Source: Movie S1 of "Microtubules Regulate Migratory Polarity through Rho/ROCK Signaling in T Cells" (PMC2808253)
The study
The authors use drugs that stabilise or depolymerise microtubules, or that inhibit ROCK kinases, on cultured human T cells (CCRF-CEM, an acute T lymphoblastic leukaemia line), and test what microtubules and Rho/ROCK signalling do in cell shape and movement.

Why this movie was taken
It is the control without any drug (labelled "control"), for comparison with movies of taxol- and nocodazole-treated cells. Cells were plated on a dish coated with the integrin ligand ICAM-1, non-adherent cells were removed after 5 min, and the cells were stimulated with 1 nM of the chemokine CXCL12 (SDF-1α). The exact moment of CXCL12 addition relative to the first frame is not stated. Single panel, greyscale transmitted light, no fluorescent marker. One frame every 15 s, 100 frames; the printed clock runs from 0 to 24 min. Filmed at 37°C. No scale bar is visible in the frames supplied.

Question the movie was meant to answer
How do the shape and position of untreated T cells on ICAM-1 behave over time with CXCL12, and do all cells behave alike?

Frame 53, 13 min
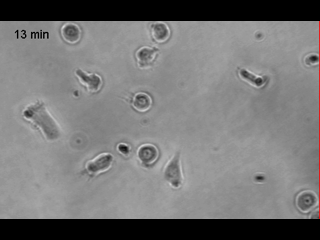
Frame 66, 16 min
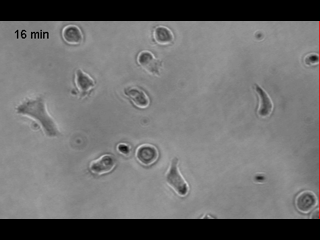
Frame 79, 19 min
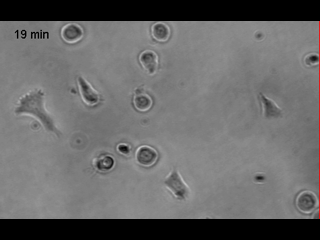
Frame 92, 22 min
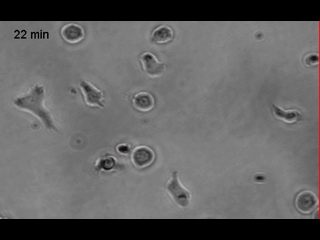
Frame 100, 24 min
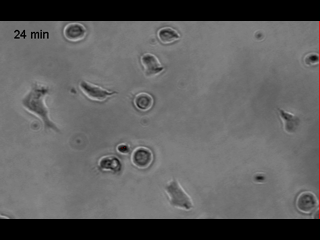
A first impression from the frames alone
A dark-rimmed, bright-centred ring forms in a stalled migrant and persists while the cell re-protrudes around it. After this cell stalls and shortens, a dark arc appears in its front half (about frames 57-71). It sharpens into a closed ring with a bright centre at 74-79. A compact round structure remains while thin veils come and go around it (83-92), and a ring or bright rounded area is still present at 92-100. The notes call this only a dense body or cortical rounding, but the other rounded cells do not show such a strong ring. It could be a large vacuole or fused macropinosome made from collapsed ruffles, a persistent bleb, or a domed body standing up on a narrow base and acting as a lens. A dying cell is also possible, although it still protrudes. A macropinosome would link failed protrusion to membrane uptake, but that is a guess.

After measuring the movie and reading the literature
Bright-centred ring is probably a raised cell's lens effect
One of 11 T cells in this movie stalls and shows a striking dark ring with a bright centre for about a minute; it comes and goes, fills the rounded end of the cell and looks like a cell in a sister movie just before it settled, so it is more likely a rounded, raised lobe acting as a small lens than a vacuole, but nothing in the film measures height or fluid.

The deciding tests, a focus series and a fluid dye, cannot be run on this movie, so the cause below is inferred. What is seen is one cell of 11 in one movie.

A T cell that had been crawling on ICAM-1 stalls, shortens and rounds, and in its former front half a dark ring with a bright centre appears. This is real: the background-normalised ring score is about 0.25-0.36 through frame 68 and reaches 0.91 at frame 76. Under a strict rule the cell passes in 12 of 100 frames, strongly in 6, and the other 10 cells never pass once letterbox-edge hits are removed. Fixed specks and the neighbouring round cell do not change, so the microscope did not shift focus.

Two corrections are needed. After a faint inner arc and swirl, the closed ring snaps into view between frames 71 and 73, within about 30 s. And it does not persist as one object: the centre darkens at 77, the spot is a dark disc at 83-84 and an irregular arc at 90-91, and a strong ring returns only at frame 100, displaced. Veils at 80-88 are real.

The best-supported cause is shape. The dark rim lies 4-6 pixels from the centre and the cell's halo at 8-9 pixels in most directions, so the ring nearly fills the rounded lobe, which formed as the outline shortened and widened. The taxol movie gives an accidental focus control: 3 of its 3 strong rings are bodies not yet settled, and the one at frame 7 closely matches our ring, with an ordinary attached cell at that position 15 s later. The paper's Figures 1A and 6D print a similar bright, dark-edged lobe in a control cell, and latex spheres in Figure 8D look alike. I put a domed or lifted lobe acting as a lens at about 65%.

Several results weaken this. Other cells in the same movie round up without a ring, so rounding alone is not enough. An attached round cell has the same profile shape at weaker contrast, and another suspended body matches poorly (0.27-0.48). The inner swirl at 64-70 would also suit a vacuole, and T cells are reported to perform macropinocytosis in a compatible size range. Against a vacuole, no ruffle is seen closing into the ring, and it is lost and regained quickly. Death is unlikely while protrusion continues, but no dye was used.

The text does not mention the event, and Figures 2, 3 and S1 do not address it. As evidence that failed protrusion leads to membrane uptake, it carries little weight.

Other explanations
Large vacuole or fused macropinosome, about 15%. For: inner swirl at 64-70, failed protrusion and veils nearby, bright interior, and it would explain why only 1 of 11 cells shows it. Against: no ruffle seen folding into it, rim almost at the lobe edge, centre darkens and the ring breaks and reforms within tens of seconds. Untested: no fluid marker.

Rounded bleb or constricted lobe in the focal plane, about 8%. For: spherical end lobe. Against: no rapid bulge, and outline area is flat at onset (241-248 px at 70-76). It overlaps with the lens explanation.

Dying cell, about 5%. For: stall, rounding, dark contents. Against: veils and shape changes continue to frame 100. Untested: no viability dye.

Foreign body or small cell landing on top, about 4%. For: fast onset; S2 frame 6 shows such an overlap. Against: nothing seen arriving, and a ring returns later.

Stage focus, compression or display, under 1%: fixed specks and neighbours unchanged. The rest is unassigned.

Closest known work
Nearest: PMC2808253 (source, opened), a bright round lobe in a control CCRF-CEM cell, Figs 1A and 6D. Same: cell type, coating, chemokine, lens-like look. Differs: rear lobe of a cell still migrating, higher magnification. What is left as new is only that one stalled cell shows it in its former front, intermittently.
PMC9630563 (opened, review): T cells perform macropinocytosis and macropinosomes are 0.2-10 micrometres, so the rival is possible; no such ring in the passages read.
PMC2276041 (opened, review): poorly adherent T cells change shape without net movement; no ring in the passages read.
PMC3428288 (opened by word search, no match).
PMC8355319, PMC5481797, PMC6376647 (not opened, abstracts only): ruffles and macropinosomes; brightfield z-stacks.
No opened paper directly documents this lens appearance for T cells.

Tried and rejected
Gradient segmentation merged the cell with its neighbour and was dropped; a dark-body outline replaced it, still rough. Scores from the S10 and S12 files were dropped because contrast and scale differ. Profile correlation is not decisive, because attached round cells also score high and one suspended body scores low. Top-edge ring hits were letterbox artefacts. Stage-focus drift rejected. 'Persists through 100' rejected as stated. Death and height cannot be tested here.

